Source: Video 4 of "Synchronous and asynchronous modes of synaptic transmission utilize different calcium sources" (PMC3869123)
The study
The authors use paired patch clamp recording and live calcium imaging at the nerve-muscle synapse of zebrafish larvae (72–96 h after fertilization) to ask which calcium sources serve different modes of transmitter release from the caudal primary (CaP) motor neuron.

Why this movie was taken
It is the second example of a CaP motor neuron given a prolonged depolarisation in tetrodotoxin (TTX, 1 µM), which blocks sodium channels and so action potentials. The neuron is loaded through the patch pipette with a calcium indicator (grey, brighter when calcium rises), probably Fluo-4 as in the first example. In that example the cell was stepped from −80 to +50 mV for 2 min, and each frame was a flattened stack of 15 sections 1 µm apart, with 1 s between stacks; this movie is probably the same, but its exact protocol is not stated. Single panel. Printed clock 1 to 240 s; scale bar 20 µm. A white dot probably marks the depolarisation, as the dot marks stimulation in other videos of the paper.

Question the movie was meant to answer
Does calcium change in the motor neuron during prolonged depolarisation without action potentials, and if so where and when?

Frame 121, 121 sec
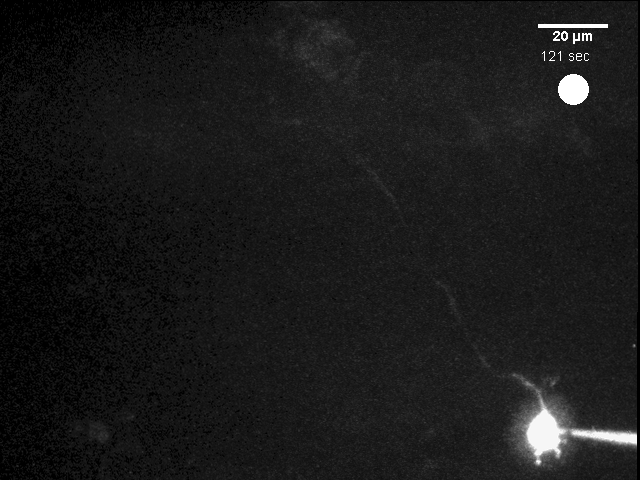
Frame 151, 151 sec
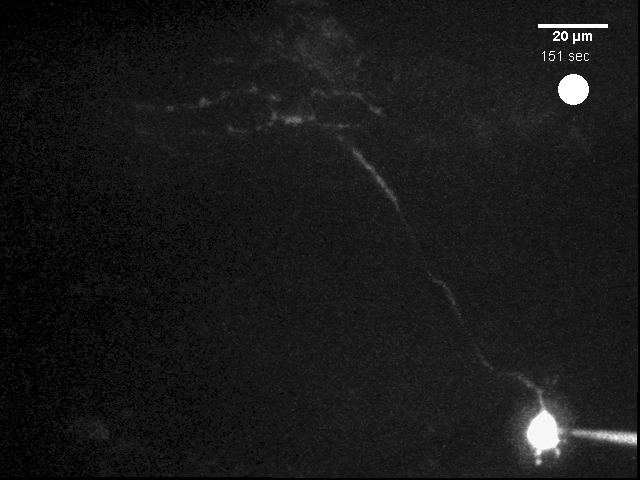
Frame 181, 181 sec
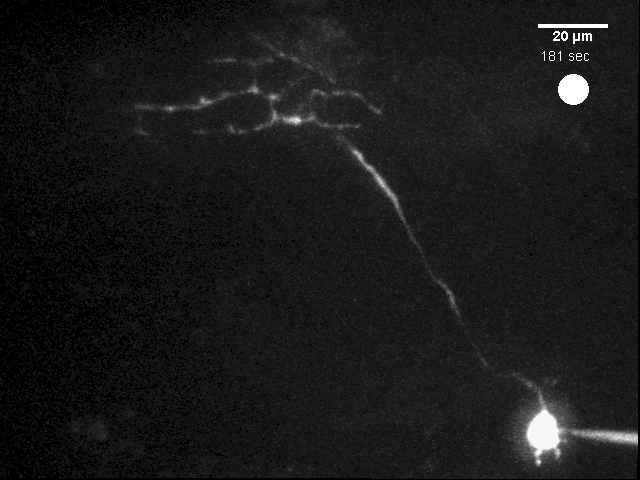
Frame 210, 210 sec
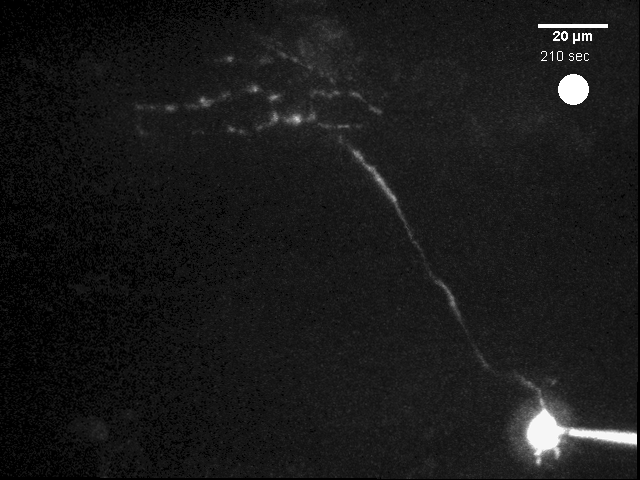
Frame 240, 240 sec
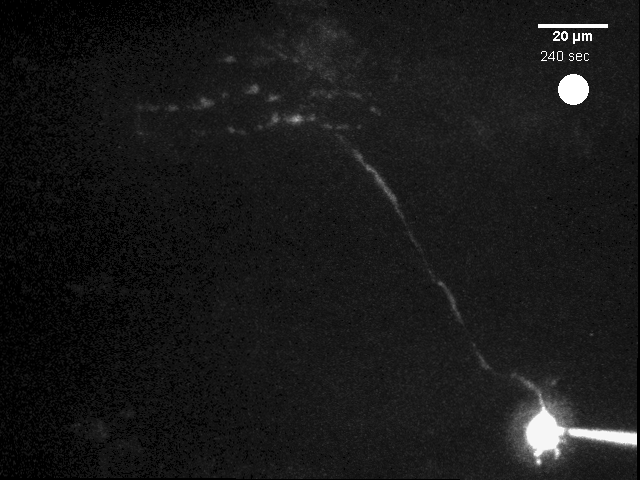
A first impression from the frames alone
A second calcium rise starts distally and runs back toward the soma. Seen: after a near plateau, the arbor and the axon 75–95 µm out step up together from 178 s. The axon 39–50 µm out follows and is about three times brighter by 183 s, and the axon 21–27 µm out lights at 184–186 s. This is the reverse of the first order, at roughly 10–20 µm/s. A renewed supply from the soma cannot give this order. Established: propagating release from internal stores can travel at speeds of this general order. Inference: the axon can regenerate calcium in either direction and the terminals can act as the starting site, so calcium news could travel from terminals toward the soma without spikes. The near-synchronous start across the arbor also allows a local regenerative calcium-entry event there that then seeds a slower wave.

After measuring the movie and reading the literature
Second axon calcium rise runs back toward soma
With nerve impulses blocked, one zebrafish motor neuron showed a second rise in calcium that began in its far branches and crept back along the axon to about 20 µm from the cell body, an event the source paper already mentions in one clause.

What cannot be tested comes first. No drug, current or voltage record accompanies this event, so its cause stays open, and it is one event in one of two TTX cells.

In this CaP motor neuron calcium rose near the soma at 6–9 s, then little changed in the distal axon for two minutes. A first event ran outward: 129 s at 21–27 µm, 132 s at 40–47 µm, 135–136 s at 76–91 µm. The arbor climbed to a near plateau.

The second event ran the other way. Half-rise came at about 179 s in the arbor and at 77–84 µm, 181–182 s at 39–46 µm, and 183.6 s at 22–26 µm. Crossings at 20, 50 and 80% give 12, 14 and 17 µm/s toward the soma. Simulated synchronous rises with the same noise never approach this slope, and a single common time fits worse. Brightness about tripled at 39–52 µm but gained only a third in the arbor. Drift, static tissue and repeated frames do not explain it.

Some measurements cut against a tidy wave. First frames above 3 SD are uneven, 178–181 s everywhere. The 50–53 µm axon lags the 43–46 µm axon, and single arbor spots are too scattered to name a starting point. The front is undetectable at 6–14 µm, where the first event was visible. The soma core is saturated. So the signal travels toward the soma, but arrival is not seen.

In Video 3, the only comparable movie, the second arbor rise comes outward: 0 of 1 repeats. Videos 1 and 2 use spike trains and were only viewed.

The reader's direction and speed hold. Their store-release reading is not established. Near-synchrony across the arbor slightly favours regenerative calcium entry, as does the authors' pharmacology, in which some calcium-channel blockers worked and store blockers did not. But those tests used another preparation, results were mixed, and the authors call the source unknown. The voltage at 178 s is also uncertain: the dot outlasts the stimulus in Video 3. Pipette brightness shifted near 127–131 s and 191 s, but not at 178 s.

The source paper already reports that the signal 'occasionally… back-propagated to the soma (Video 4)'. Figure 11, the only TTX figure, plots only Video 3. What is left is a speed, a distal start and an apparent stop about 20 µm from the soma, in one cell. I class it as in the source paper, with low interest.

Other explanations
1) Store-release wave: about 25%; speed allows it, the paper's spike-train pharmacology leans against, untested in TTX. 2) Recording or voltage change launching the event: about 10–15%. Pipette brightness fell from about 127–131 s and recovered from 191 s, flat (0.60–0.64) at 172–190 s, so no visible change marks 178 s; but command voltage is unknown. If the step lasted 2 min it ended near 126 s; the dot is no guide, staying on 8–180 s in Video 3 where Figure 11B marks 120 s. 3) Synchronous rise read as ordered through noise: <2% by simulation and model comparison, although the 3-SD first-crossing test alone is ambiguous. 4) Focus, illumination or splicing: <3%. Stack scanning can shift a segment by about 1 s at most (inference from 1-s stacks), less than the 4–4.5 s lag. 5) Diffusion alone: about 5%; not modelled. A threefold rise 30–60 µm from the distal axon within seconds makes it unlikely (inference). 6) Resupply from soma: against it, the order and the absence of a rise at 6–14 µm.

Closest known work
PMC3869123 (source; passages opened): same cell and movie, back-propagation stated. Left as new: only return speed, near-synchronous distal start and the apparent stop about 16–20 µm from the soma, in one cell. PMC6379310 (passages opened): review citing the source for a delayed calcium rise with P/Q channels blocked; the passages read mention no return wave. PMC6045568 (passages opened): model of store-driven waves in dendrites, about 1 µm/ms, some dying within 20 µm; much faster, no axon data. PMC4325909 (search abstract only): antidromic sodium spikes failing to enter motoneuron somata; a different signal.

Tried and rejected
Drift, repeated frames, general brightening, soma-driven resupply. Single-spot ordering inside the arbor: too noisy. First-crossing onset: uneven, replaced by level crossings at 20/50/80% with a synchronous negative control. Pipette brightness as a step marker: inconclusive. One trace panel in a check was unusable and a check stopped part-way with a formatting error, rerun as a check.

